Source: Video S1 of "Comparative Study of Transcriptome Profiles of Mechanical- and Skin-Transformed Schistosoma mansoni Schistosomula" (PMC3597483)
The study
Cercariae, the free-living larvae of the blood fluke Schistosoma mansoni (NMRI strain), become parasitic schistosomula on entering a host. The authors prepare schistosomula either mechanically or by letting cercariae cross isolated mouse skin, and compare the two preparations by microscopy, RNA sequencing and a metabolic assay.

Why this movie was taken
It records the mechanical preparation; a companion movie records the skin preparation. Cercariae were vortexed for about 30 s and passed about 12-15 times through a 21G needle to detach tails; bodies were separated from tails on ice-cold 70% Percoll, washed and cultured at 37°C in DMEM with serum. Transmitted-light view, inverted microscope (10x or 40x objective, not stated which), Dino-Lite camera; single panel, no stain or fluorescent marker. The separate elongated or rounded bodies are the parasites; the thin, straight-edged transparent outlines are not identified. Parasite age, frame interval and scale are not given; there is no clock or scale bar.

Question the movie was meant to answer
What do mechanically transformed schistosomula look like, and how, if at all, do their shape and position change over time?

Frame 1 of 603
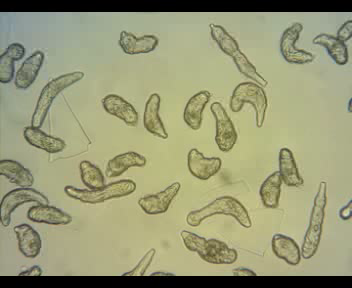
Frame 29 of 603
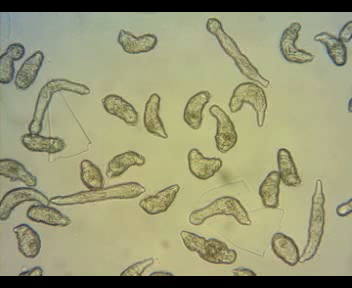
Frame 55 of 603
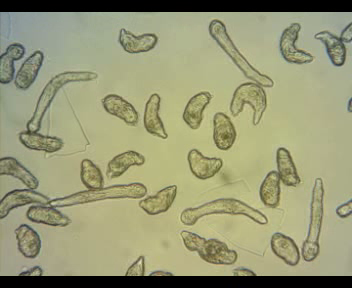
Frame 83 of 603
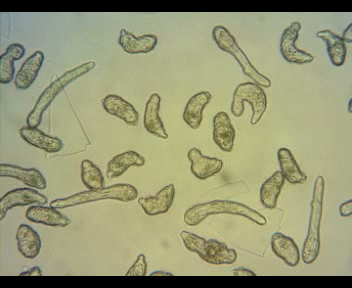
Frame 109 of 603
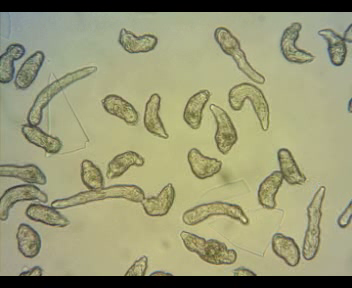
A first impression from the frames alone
A directional stroke, point then rounded end then merging, recurs in several larvae. Seen: the summary rests this sequence mainly on the U, but other larvae show it too. The slender larva's lower end goes from thin or pointed to bulbed, then merges (35-55-69; 224-241-276; 345-377-396; 568-603 without the merge yet seen). The upper-right rod's upper tip goes from pointed to knob to broad head (1-29-83; 482-551-585). The dark central larva goes from a fine tip to a rounded neck (109-121, 207-224, 413-431, 534-551). In the sampled frames a rounded swelling usually follows a point. Inference: a travelling wave of circular-muscle squeeze then release, perhaps a probing or penetration motor pattern running in larvae that never crossed skin. A passive alternative is that tissue refills any squeezed tip.

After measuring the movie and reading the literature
Young blood flukes repeat a one-way head stroke
In this film, active blood-fluke larvae repeatedly push out a thin tip at one end, swell it into a bulb and draw it into the body, usually in that order, which looks like their ordinary crawling cycle run almost on the spot.

The reader noticed that several larvae turn a fine tip into a rounded end that then disappears into the body, in that order. I confirm it, with exceptions. At 8-frame steps I saw five strokes in this order in the four named larvae. In the slender larva one bulb formed with no point visible beforehand and one point went blunt without a bulb.

I then made the test the reader asked for. I built width kymographs and asked whether tip width and neck width trace a loop in one sense; reversing the movie flips the sign. In the main movie 5 of 5 larvae turn in the predicted sense at all three width windows, 3 of 5 significantly throughout; the U never reaches significance. The opposite end of these larvae does not turn that way. Limits: ends and larvae were picked by eye as active, cycles are few, no correction was made for multiple tests, and the slender larva gave the wrong sign until its touching neighbour was properly removed. I did not tally every point-to-bulb and bulb-to-point change.

The companion movie shows that the stroke is not peculiar to larvae that never crossed skin. One skin-transformed larva shows it in full, and 4 of 5 measured have the same loop sense, 2 significantly throughout; s8 is inconsistent. Two of the five also have a weak positive loop at the other end.

The simplest account is the ordinary crawling cycle: squeeze the head forward, swell it, pull the body up. That the active end is the head is inferred from its granular contents and oval organ, and the clear or notched opposite end. Muscle action is inferred too. Net travel is forward in 8 of 11 series and backward in 3, so the stroke often runs nearly on the spot. Passive refill cannot be excluded: tips widened during lengthening in 4 series and shortening in 7. No fixed-speed travelling wave was shown, and nothing here indicates a dedicated penetration programme.

The source paper says only that the preparations look indistinguishable; its Figure 2 is stills. The nearest paper I opened, PMC3409125, already reports that larvae elongate and round up without moving off; others agree, and anatomists assign leech-like crawling to the trematode front region. What is left is the order of the tip shapes and its time direction in ten larvae. I did not find that spelled out, but older closed literature was out of reach. It is a fuller description of a known movement, of modest interest.

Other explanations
1. Passive refill of any squeezed tip, without a head-led motor pattern: 14%. For: fluid in a soft closed body must fill whichever part relaxes, and the pixels cannot exclude it. Tip widening came with lengthening in 4 of 11 series (m4a +3.9, m6 +2.8, s10 +12.8, s2 +0.1 px) and shortening in 7 of 11 (m1 -1.4, m3 -2.5, m4b -2.5, m5 -5.8, s1 -1.4, s3 -8.0, s8 -5.2), so it does not discriminate. Against: in the main movie the opposite end shows no positive loop in 5 of 5 larvae. But in skin larvae the opposite end is weakly positive in 2 of 5 (s1 +0.45, s3 +0.11, neither significant), so one-endedness is firm only in the main movie.
2. A penetration or gland-discharge programme separate from crawling: 4%. Fits a head-led stroke, but no barrier, stimulus or secretion is seen, and the stroke persists after skin crossing.
3. Artefact (focus, tilt, splice, compression): 2%. Against: outlines sharp through the strokes, larvae out of phase, main-movie frame differences show no jump above 3.54 grey levels. Video S2 contains at least one identical frame pair (minimum difference 0.0), which cannot create an order of shapes.

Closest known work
Nearest: PMC3409125 (opened in passages): motile schistosomula 'frequently elongate and then round up' without translocating. Same: the in-place cycle. Left as new: the order of tip shapes and its direction in time, in the 10 larvae measured.
PMC3471343 (opened in passages): movement by elongation and contraction within a 'movement cycle', shape as time series. Differs: no axial width profile or time direction.
PMC6375649 (opened in passages): skin-stage larvae show regular elongations and contractions, straight or to the side. Differs: no tip sequence.
PMC4571110 (opened in passages): the front region of trematodes is specialised for leech-like crawling, and the anterior organ for penetration. Differs: muscle anatomy of other species.
PMC5120492 and PMC2442878, opened in passages: no stroke description found. Older closed-access work on larval creeping could not be searched.

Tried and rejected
Tracking let the slender larva swallow its oval neighbour; template subtraction drifted; darkness watershed leaked along the neighbour's rim and gave a loop of the wrong sign, -0.53 turns; those slender-larva numbers were discarded. A check gave no output (probably timed out). Skin larva s8 gave -0.17, -1.13 and +0.50 turns at three windows and +0.41 on unranked widths: no consistent sense. Cross-correlation lags varied widely between larvae, so a travelling wave of fixed speed was not shown. Tip widening against length change did not separate refill from active dilation. Larvae m10 and s9 were tracked but not tested, because m10 hardly cycles and s9's tip identity jumps.

